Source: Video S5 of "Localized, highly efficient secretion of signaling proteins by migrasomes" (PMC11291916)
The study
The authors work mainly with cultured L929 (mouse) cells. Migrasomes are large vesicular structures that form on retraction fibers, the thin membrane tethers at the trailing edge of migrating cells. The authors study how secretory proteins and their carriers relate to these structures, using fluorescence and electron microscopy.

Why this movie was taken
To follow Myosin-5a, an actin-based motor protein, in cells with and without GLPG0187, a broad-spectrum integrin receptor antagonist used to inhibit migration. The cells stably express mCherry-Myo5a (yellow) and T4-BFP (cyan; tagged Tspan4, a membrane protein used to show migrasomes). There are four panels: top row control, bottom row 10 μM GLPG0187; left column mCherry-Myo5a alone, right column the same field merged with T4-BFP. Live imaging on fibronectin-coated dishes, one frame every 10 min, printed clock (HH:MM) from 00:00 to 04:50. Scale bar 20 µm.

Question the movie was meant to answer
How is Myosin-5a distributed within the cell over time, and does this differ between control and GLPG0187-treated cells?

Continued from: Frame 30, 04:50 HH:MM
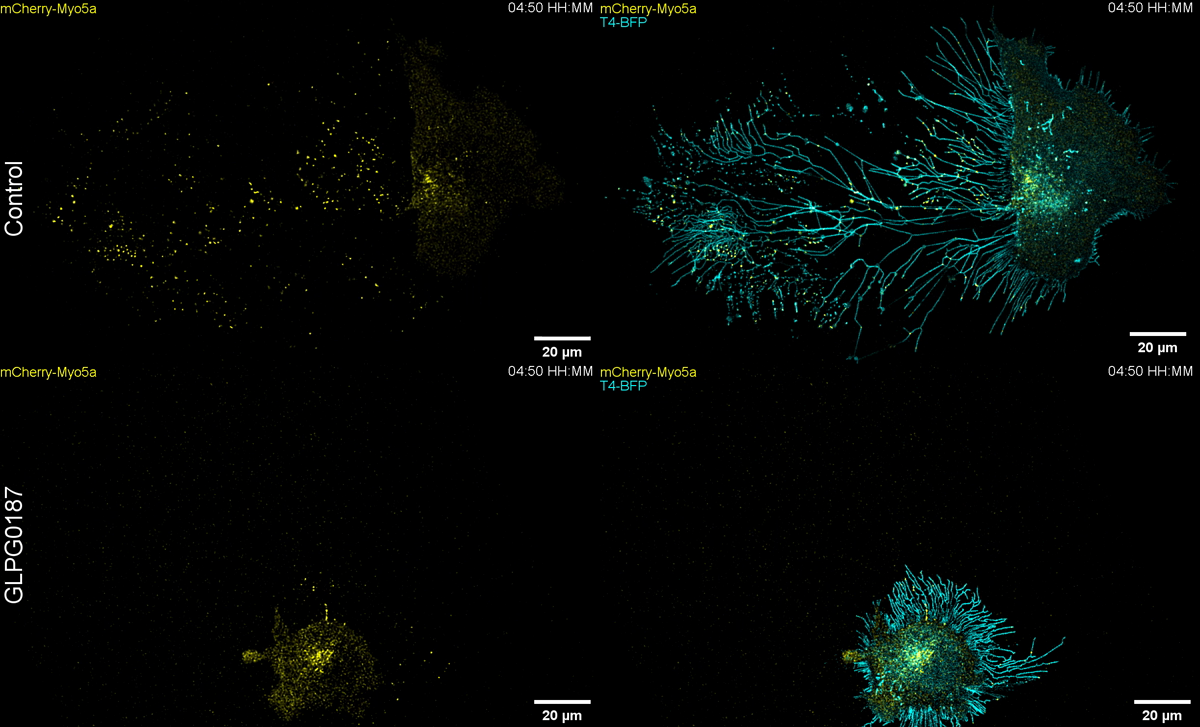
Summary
A migrating cell grips fibronectin through integrins, advances its front and pulls in its rear, drawing trailing membrane into Tspan4-marked retraction fibers. The control cell already had a fiber fan at 00:00. Despite repeated changes of front, its rear beside the nucleus advanced about 70 µm by 04:50. Myosin-5a formed a diffuse cytoplasmic pool and a juxtanuclear cluster that repeatedly loosened and regrouped, stayed in the rear half of the cell and ended closer to the rear edge. Puncta lined the rear edge from the start, notably at 00:00–00:30, 02:20 and 03:10, then appeared on fibers just behind it; distal puncta mostly held their places and brightness, while the cell body dimmed by more than half. This fits delivery to the rear followed by retention as the edge withdraws. Ten-minute sampling does not resolve walking, but in a companion movie at 30 s intervals Myosin-5a streaks extend along fibers and condense into puncta within minutes, and a later review describes Myosin-5a bringing secretory vesicles to fiber bases and along their actin into migrasomes (PMC12408842).

The GLPG0187-treated cell kept making and withdrawing lobes, with little net translocation until one edge drew back about 9 µm after 04:20, probably because its integrin grip was too weak. Myosin-5a filled these lobes, but few puncta built up among its shorter fibers.

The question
The movie answers this partly. In the control, Myosin-5a occupies the cytoplasm, juxtanuclear cluster, rear edge and fibers, and its deposited trail grows as the rear advances (00:00, 01:10, 02:20, 03:40, 04:50): puncta on fibers rise from about 65 to 220 while fiber length grows about 2.5-fold. In the treated cell, it stays mainly in the juxtanuclear cluster, cytoplasm and transient lobes; puncta on visible fibers number 13–27 and show no net gain. Per fiber length the contrast is smaller: roughly 5–7 per 100 µm in the control against 3–6 in the treated cell for the first three hours, separating to about 8 against 3 by the end. So the strongest difference is a growing trail tied to sustained retraction, not an absence of motor from treated fibers. The mechanism remains open: one cell per condition is shown, the cells began with different shapes and fiber fields, the treated cell's fibers run out of the field, and the antagonist affects spreading as well as migration. Active transport, trapping and residence inside migrasomes cannot be separated here.

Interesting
Fibers load unevenly. In the control, puncta are dense behind the nucleus-side rear but sparse on many side-arm fibers (03:40, 04:50). In the treated cell, withdrawn lobes leave nearly bare fibers, yet a few puncta line up where one edge steadily retreats (04:30–04:50), after a streak joined that edge to the juxtanuclear cluster at 04:10. Carrier supply may be directed from the juxtanuclear pool to a slowly retracting edge. The pattern is clear, the cause uncertain. Seconds-scale tracking, puncta counts per fiber length and a motor-dead Myosin-5a would test it.

Control fibers break into beads tract by tract: one between 00:40 and 01:00, others by 02:30, much of the outer fan by 04:50, while many Myosin-5a puncta persist. In other cells retraction fibers eventually break and release migrasomes (PMC5674152). I am confident of the beading, because neighbouring fibers stay sharp and continuous, and less sure what remains. Correlative electron microscopy and a membrane-continuity test by photobleaching would help.

Treated-cell lobes contain Myosin-5a but relatively little Tspan4: their Myosin-5a to Tspan4 ratio is about five times that of the body (00:00, 02:40). They may be cytoplasm-rich protrusions, possibly blebs, with Tspan4 partly excluded or slow to enter. The difference is clear, its cause speculative. An inert cytosolic marker, a general membrane dye, actin imaging and faster acquisition would distinguish these.

